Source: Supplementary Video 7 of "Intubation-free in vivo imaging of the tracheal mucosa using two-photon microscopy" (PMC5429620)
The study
The authors build a window and stage for two-photon imaging of the trachea in living, anaesthetised, spontaneously breathing mice. The trachea is held still either by a tube inside it (intubated setup) or by small external side supports (intubation-free setup), and the two methods are compared.

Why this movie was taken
It is the second example comparing intraepithelial dendritic cells, immune cells of the tracheal epithelium that carry cellular extensions, under the two setups. The mice are CD11c-EYFP reporters; yellow marks EYFP-expressing CD11c+ cells, described as dendritic cells. No other marker is described for this movie. Left panel: "Non-intubated setup", scale bar 40 µm. Right panel: "Intubated setup", scale bar 30 µm; the two panels are therefore labelled with different scales. Each panel has a printed clock (hh:mm:ss.ms), running from 0 to 1 h 28 min over 89 frames, about 1 min per frame.

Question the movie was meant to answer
How do the shape and extensions of these cells behave over time in each setup, and does the way the trachea is held make a difference?

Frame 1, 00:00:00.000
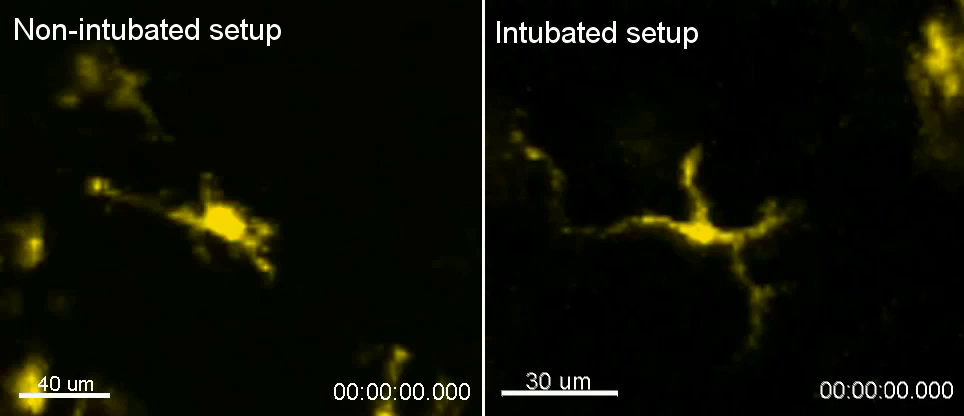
Intraepithelial dendritic cells are the sentinels here: CD11c+ cells lodged low among the epithelial cells of the trachea, feeling their surroundings with dendrites. In explanted mouse trachea, such dendrites extend and retract over minutes without crossing into the lumen, and the bodies move less than 1 µm per minute (PMC4366375). Elsewhere in the conducting airway, branched intraepithelial cells are sessile, while rounder ones beneath the epithelium migrate (PMC7053491). EYFP fills the cytoplasm of CD11c-expressing cells, so it reports cell shape but not antigen uptake or activation; the surrounding epithelium is unlabelled and therefore dark. The experiment asks whether these extensions behave differently when the trachea is held from inside by a tube, which could press on or irritate the mucosa, or by external supports.

At the start, both featured cells are already branched. The non-intubated cell has a bulky body with one long process, roughly 55 µm, ending in a bright knob, plus several short protrusions clustered at the opposite side. The intubated cell has a small body and slender arms in several directions, the longest bending along a path of about 60 µm, perhaps steered around epithelial cells. Other CD11c+ cells lie nearby in both. This difference precedes any observed change, and with one main cell per setup it may be ordinary variation, or depth and orientation, rather than a tube effect.

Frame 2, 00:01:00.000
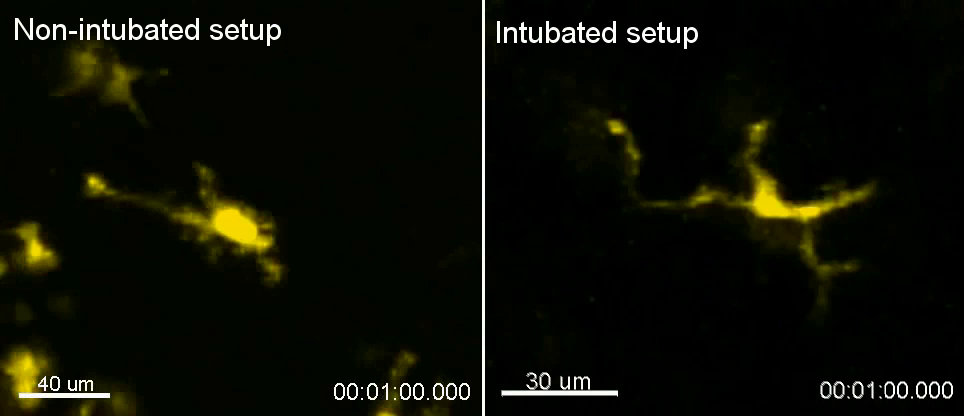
The tissue in the intubated trachea has shifted bodily, carrying its dendritic cell along; the cell has not crawled. Its body, bends and branch points move together by roughly 20 µm in one minute while keeping the same layout, and the neighbouring cell leaves the field in the same direction. A migrating dendritic cell would be expected to remodel its arms through the epithelium, and rarely moves this fast. Breathing, muscle tone or settling against the tube could cause the slip. The body now looks fuller and a side twig on one arm clearer, but a change of depth could explain both, so I would not yet call this growth.

The non-intubated cell largely stays in place: its long process remains anchored at the knob, while the body lies a few micrometres farther away and its short protrusions differ in outline. That may be local actin-driven remodelling, but a small focal shift is equally possible, since a neighbour also sharpens.

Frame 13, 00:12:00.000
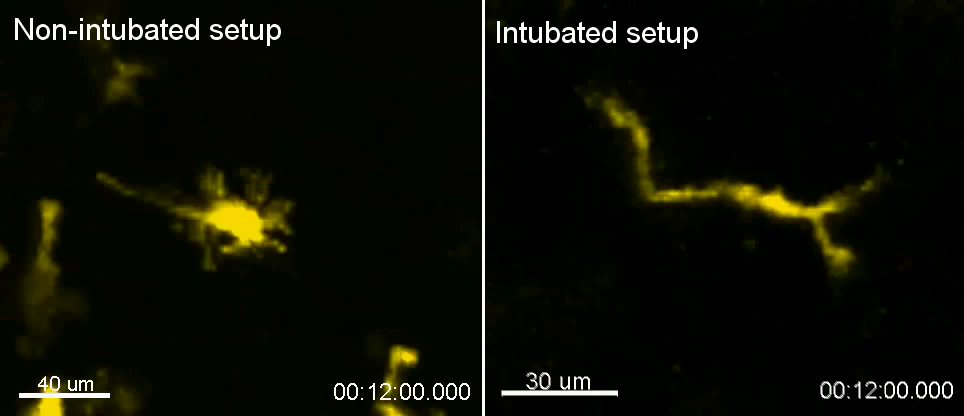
Both featured dendritic cells are now remodelling their arms while their bodies stay nearly fixed, so they are probing in place, not migrating. The non-intubated cell puts out a fringe of short protrusions around much of its body, mostly from about 5 minutes on, while the knob on its long process shrinks to a thin tip. This supports the local remodelling I left open earlier. It probably reflects actin polymerising at many sites as the distant contact is given up. A neighbour changes more, stretching from a compact shape into a column, with its leading end advancing almost 20 µm between about 6 and 10 minutes.

The intubated cell simplifies. Its upright arm, about 17 µm long, is gone by 5 minutes; a side twig appears along the long arm, then disappears by 8 minutes, and the lower arm shortens. The long arm's bend stays put, which argues for genuine retraction, although arms tilting out of focus could contribute. As the body narrows and the long arm thickens, cytoplasm probably flows into it. Tube contact could favour retraction, but one cell cannot show that.

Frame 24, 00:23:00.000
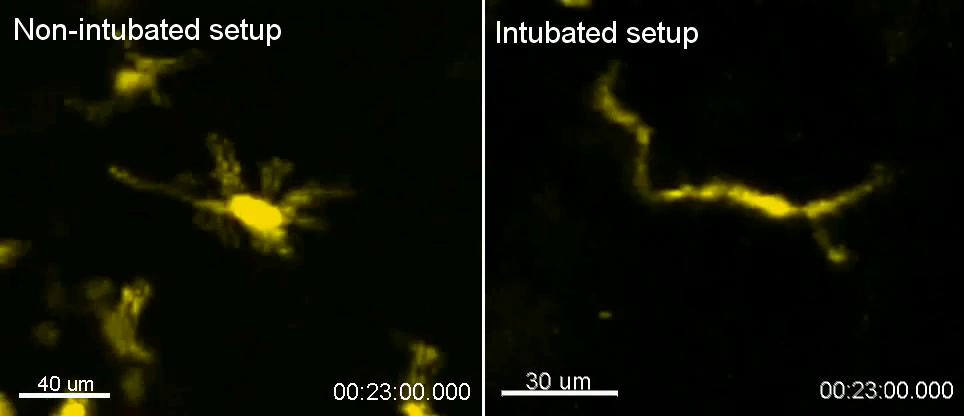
The non-intubated dendritic cell is now extending its probing arms. Its body keeps about the same size while the short fringe becomes longer processes: one lateral arm goes from about 15 to 30 µm, and another grows beyond the opposite side of the body, most clearly after about 18 minutes. Cytoplasm probably moves into actin-supported arms. The long process survives with its tip still distinct, so my suggestion that its distant contact was being given up looks wrong. The body moves about 10 µm across the field, but two neighbours drift most of that distance with it, so the cell itself has shifted only a few micrometres away from that tip.

Among its neighbours, the columnar cell's narrow arm fades while a diffuse mass beside it becomes elongated and branched by 21 minutes. One cell may be relocating, or a second may be rising into focus.

The intubated cell keeps its bend and fork, but the far end of its long arm swings to a new direction by roughly 8 µm, and its lower arm thins. It is therefore still motile at its tips, though remodelling less, which may reflect the individual cell rather than the tube.

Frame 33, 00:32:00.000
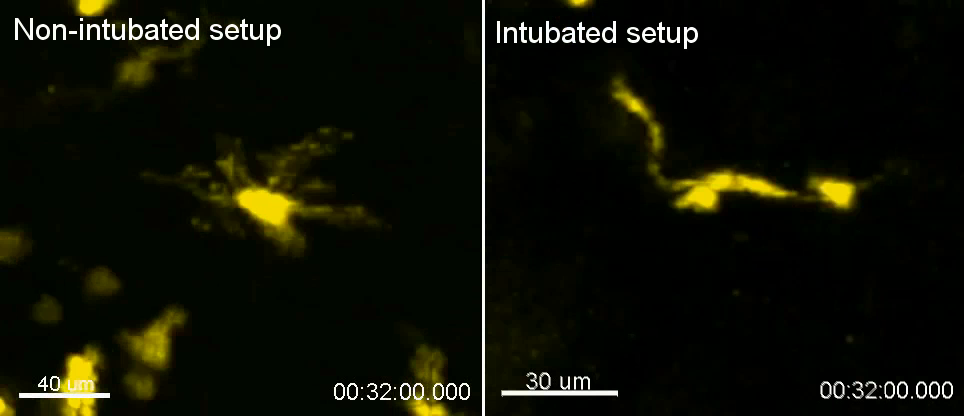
The intubated dendritic cell has abruptly reorganised after holding its fork steady until about 28 minutes. Its roughly 15 µm lower arm shortens and vanishes by 30 minutes, its far arm fades to a trace, and a compact mass about 9 µm across swells where they met. That order suggests retracting arms pooled their cytoplasm there, fed partly by the body, which tapers to a thin bridge. A second mass near the bend, present by 32 minutes, is less certain: it could be a lateral bulge, or another CD11c+ cell arriving from a different depth, which could also explain the first.

The non-intubated cell is shifting its arms to one side. Its long process retracts progressively, from about 60 to 45 µm, while opposite arms lengthen to around 40 µm. Its body barely moves, so this is redirected probing, not migration. My reversal at 23 minutes was premature: the distant contact does appear to be given up. Nearby, one branched cell compacts and another extends into view, so remodelling is not confined to the featured cell.

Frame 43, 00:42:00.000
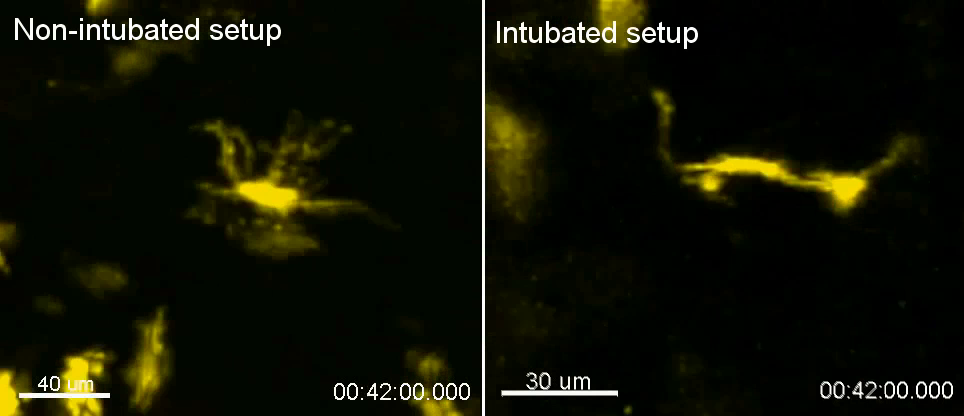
The intubated dendritic cell is moving cytoplasm from its bend toward its far end, on top of a shared drift of a few micrometres. The mass at the bend spreads into two short feet by 35 minutes, then drains to a small knob, while the arm beyond the bend shortens from about 28 to 19 µm. The thin bridge thickens, and the far mass becomes triangular and extends a process of about 17 µm. This continuity favours one remodelling cell over the arriving cells I raised at 32 minutes. Diffuse CD11c+ masses also appear nearby, probably from another depth.

The non-intubated cell completes its withdrawal of the old long process: it still reaches far at 37 minutes but is roughly halved by 39. It replaces this single reach with a curling arm, finer strands and a broad veil, perhaps a lamellipodium-like sheet or out-of-focus arms. A neighbour narrows into a spindle of about 40 µm. Dendrites thus turn over in both setups, arguing against a tube simply freezing them.

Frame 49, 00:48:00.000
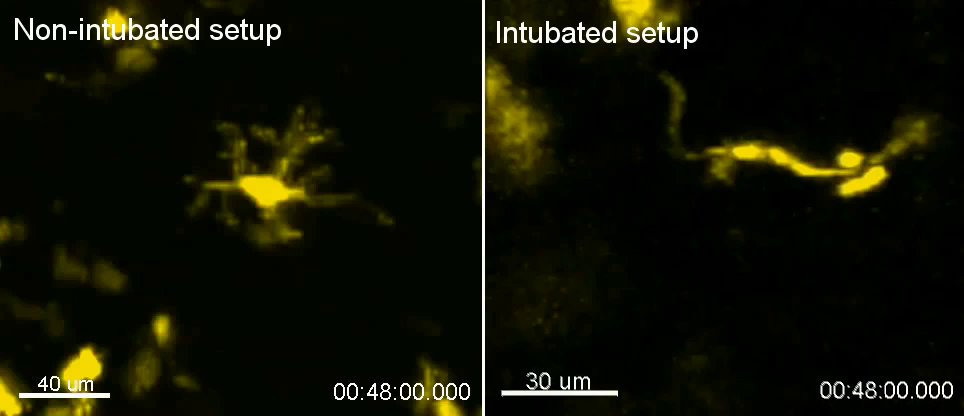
The intubated dendritic cell is splitting its far mass into two lobes, mostly in the last two to three minutes. The mass keeps its triangular shape until about 45 minutes; then its downward process is drawn in and a cleft opens, leaving a rod about 13 µm long aligned with the far arm and a rounded knob of 6-7 µm. The bridge leading there already looked double-stranded, so two branches probably separate around an epithelial obstacle; division or an overlapping CD11c+ cell is less likely but not excluded. From about 46 minutes the body also constricts into swellings, perhaps by actomyosin squeezing cytoplasm along. The knob at the bend fades to a wisp, continuing the transfer away from it.

The non-intubated cell holds its body in place and trims its arms: the veil narrows and the branches look more beaded, while one lateral process persists. Its spindle neighbour collapses to a compact knob with a faint trace by 46 minutes, through retraction or by leaving the focal plane.

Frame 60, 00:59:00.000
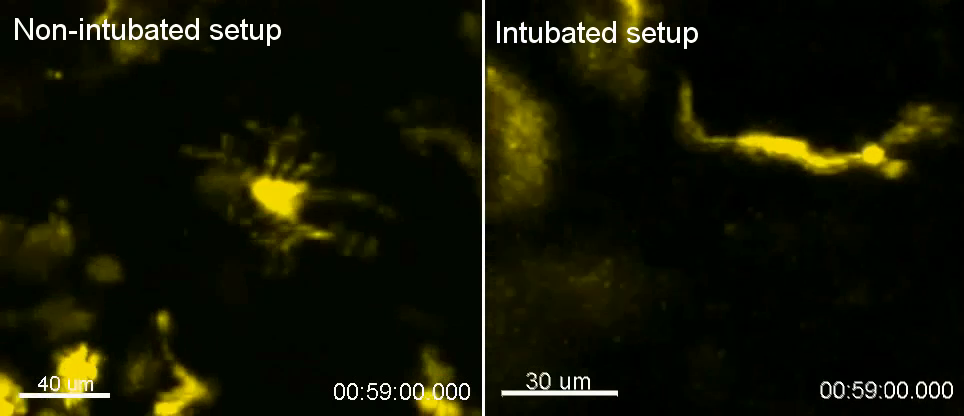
The intubated dendritic cell is rounding up its far branches while its body evens out, but it is not clearly drawing cytoplasm inward. Its 13 µm rod rounds up by 50 minutes and shrinks to a knob of about 5 µm by 52; the body's swellings then merge into a continuous spindle, slightly thicker than before. If the body were filling from the shrinking rod, it should brighten as the rod dims; instead body and branches dim together around 52 minutes, the whole cell losing about a fifth of its signal, and both recover by 54. Tilting through the focal plane therefore explains part of these changes. The rounded partner knob shrinks, then refills by 57 minutes as the lower one dims, which still suggests that the branches share one cytoplasm and weakens the division idea. The wisp at the bend disappears.

The non-intubated cell stays close to its site while its arms turn over: a new arm emerges below the body by 52 minutes and reaches about 45 µm, and one lateral process gives way to a veil, then finer strands. Its knob-like neighbour extends a process from about 50 minutes, and by 57 most signal lies at the far end, roughly 30 µm away, with a thin tail behind. That resembles a cell body following its leading process, probably true migration, unless two cells overlap.

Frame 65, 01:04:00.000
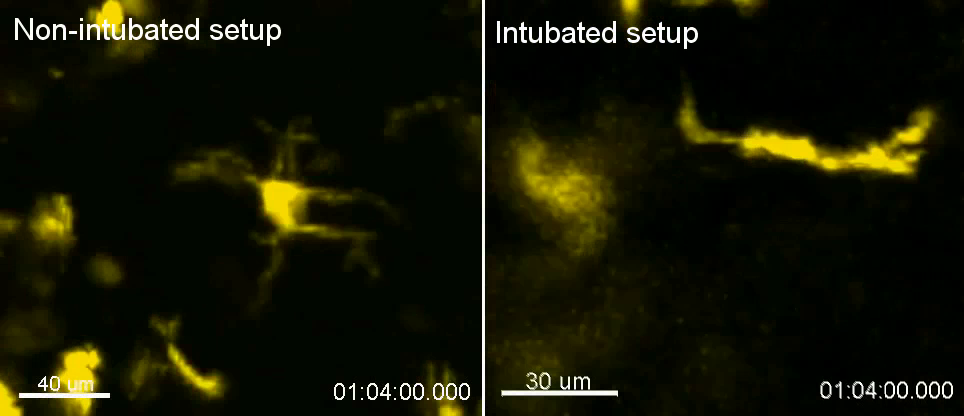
The deeper CD11c+ layer in the intubated trachea is sliding past the featured cell, which more likely reflects tissue layers slipping or a change of depth than one cell migrating. A diffuse mass moves more than 15 µm in five minutes, its rear clearing the field edge by 63 minutes, and the fainter masses below it shift roughly the same way, most strongly after 61 minutes, while the featured cell and its bend stay within about 2 µm. Several cells crawling together at about 4 µm per minute would be unusual for tracheal dendritic cells (PMC4366375), though the masses blur too much to exclude it. The featured cell also changes shape: from about 62 minutes its round knob flattens into the lower branch, which thickens, while the upper branch becomes narrower and better defined. This merging supports two branches of one cell, although the whole cell also brightens by about a fifth, so some of the thickening may be a shift toward focus.

The non-intubated cell stays in place and replaces its crowded short fringe with fewer, longer arms. The veil beside it gives way to a lateral arm of about 40 µm, and a process below extends to about 30 µm, probably through selective stabilisation of some protrusions. Its neighbour thins into a spindle but advances little and keeps a branched tuft behind, which weakens my migration reading.

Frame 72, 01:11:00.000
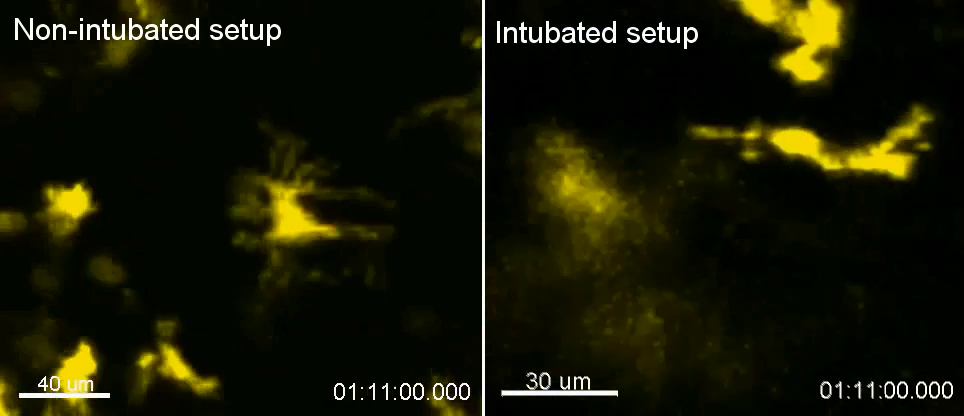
The intubated dendritic cell is giving up its old bend while another CD11c+ cell approaches. The 13 µm arm beyond the bend shortens steadily and is gone by about 69 minutes, leaving a straight stub that still ends where the bend was. Meanwhile the body compacts into an oval about 12 µm long and pinches off from two small feet behind it, still joined to the stub. The far branches hold, so the cell is probably drawing cytoplasm inward with actomyosin, shifting its centre only a few micrometres. The newcomer pushes a lobe in by about 17 µm, mostly before 69 minutes, then stalls some 12 µm short; whether its whole body is migrating is unclear. The diffuse mass below now advances little.

The non-intubated cell withdraws its 40 µm lateral arm into a short veil, and its lower process frays into faint strands, while two parallel arms opposite persist and the body tapers into one, its centre shifting several micrometres while a nearby round cell stays put. That hints at slow crawling as well as probing. Stabilisation, as I suggested at 64 minutes, can therefore apply only to that pair. Both cells still reshape, but the intubated one has lost another arm without growing a replacement, whereas the non-intubated one keeps arms on several sides; whether the tube causes this cannot be told from one cell each.

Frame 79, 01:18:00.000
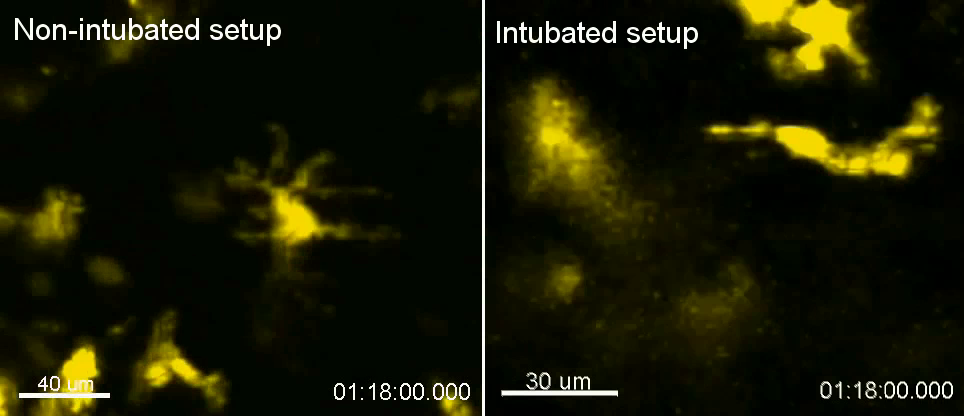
The CD11c+ cell approaching from above in the intubated trachea stops advancing and branches. Its single lobe puts out a side foot by 75 minutes, broadens at 76, and by 78 forms a star of short arms, so it is probably probing several directions rather than migrating. The featured cell largely holds its body and far fork, although the lower of the two feet behind the body fades to a trace by about 77 minutes and the upper merges into the thin stub.

The deeper diffuse mass elongates into a rod about 25 µm long, then its signal concentrates at the end away from the small spot that appears below by 76 minutes. Cytoplasm may be flowing to a leading end, but several blurred cells sharpen together, so movement of their layer toward focus is equally plausible.

The non-intubated cell resolves its crowded fringe into separate, radiating arms, one roughly 30 µm long, while the fine lower strands retract. Its parallel pair frays briefly around 74 minutes yet survives, consistent with selective stabilisation. On the opposite side, a dim patch reaches out from the short veil, from about 35 to almost 50 µm from the body, probably the spread end of one arm or another cell beside it. Its knob-like neighbour becomes dimmer and less compact, through spreading or defocus.

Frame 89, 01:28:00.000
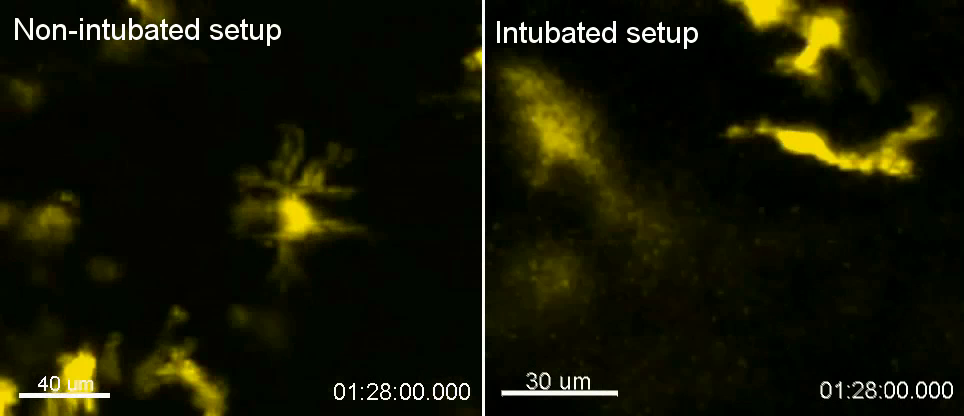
The two dendritic cells end in different states: the non-intubated cell is still turning over a crown of arms, while the intubated one has settled into a nearly bare spindle that changes little. In the intubated trachea, about 60 µm of process length remains, compared with roughly 100 µm through the first half hour, with few distinct tips, and its outline now changes about half as much over five minutes as it did around 12-23 minutes. The double-stranded bridge thins to a single strand by about 81 minutes, then partly refills in beads by 88, while the rear stub shortens by about 6 µm. Cytoplasm may shuttle between body and branches, but the whole cell also dims by about a quarter, so some of this is loss of focus. The star-shaped cell above folds down to one lobe by 82 minutes, forks again at 83, then keeps one thick arm, so its multidirectional probing was brief. Several diffuse deeper masses blur or fade, which favours a focus shift over the cytoplasmic flow I suggested at 78 minutes.

The non-intubated cell regrows a lower process by about 80 minutes and shortens it again by 85. Its parallel pair loses roughly 10-15 µm, so their stabilisation is only relative. The dim patch beside it returns to the body between 82 and 84 minutes, its reach falling from almost 50 to about 33 µm, which suggests a retracting veil more than another cell.

Dendrites thus turn over vigorously under external supports and fade under the tube, but one featured cell each cannot show that the tube is the cause.

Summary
CD11c+ dendritic cells sit among unlabelled epithelial cells and probe them by extending and retracting arms, probably through actin assembly and actomyosin contraction. EYFP reports their shape, not antigen uptake or activation.

The non-intubated cell began with a 55 µm process. By 23 minutes it had radiating arms; between 37 and 39 minutes the old process largely withdrew. Its arms kept turning over to the end, with two parallel ones prominent at 64 minutes and shorter at 88. Its body ended about 30 µm from its start; neighbours drifted about 20 µm with it, leaving perhaps 10 µm of slow crawling.

The intubated cell shifted about 20 µm with its tissue in the first minute. It lost its upright arm by 5 minutes and its lower arm by 30, then gathered cytoplasm into far branches, two-lobed at 48 minutes. It abandoned its bend by about 69 minutes and ended as a short, thick spindle with a fork.

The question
The movie shows a difference but not its cause. The non-intubated cell gains and keeps arms: total process length rises from about 125 µm in the first minutes to around 200, and is still about 175 at the end, with as many tips as at the start or more. The intubated cell loses them: from about 100 µm through the first half hour to about 60, with tips roughly halved, and its outline changes progressively less. Intubation does not freeze dendrites at once (compare 0, 32 and 48 minutes), but arms lost are not replaced.

A companion pair from the same study points the same way: its intubated cell collapses to a compact mass within about an hour, while the non-intubated one still extends arms. That makes individual variation a weaker explanation, though the cells differed at the start, scales differ, and depth or tilt can hide arms. Pressure, irritation or leaking vessels could each link tube to cell; this movie reports none of them.

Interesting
1. Arms may compete for a shared cytoplasmic pool. In the intubated cell, far masses swelled as the bend drained (32-42 minutes) while its total signal stayed nearly constant. Later swings (48-88 minutes) changed the whole cell's brightness, so they are weak evidence. I am moderately sure of the early transfer. Volumetric imaging with photoactivated cytoplasmic protein would test it.

2. One bend persisted for more than an hour while the arms around it changed, and the stub still ended there afterwards, so an epithelial junction, nerve or adhesion site may anchor the process. I am fairly sure the bend lasted, but its cause is a guess. Labelling epithelial membranes and nerves, or blocking E-cadherin, would test this.

3. CD11c+ signal outside the intubated cell rises about tenfold between 28 and 78 minutes. Recruitment is possible: in another intubated trachea from the study, vessels leak dye and cells accumulate within an hour. But the deep masses moved together at 61-64 minutes, so swelling or slippage that carries a deeper layer toward focus fits as well. Confidence is low. Deep, drift-corrected stacks and cell counts in several mice per setup would decide.

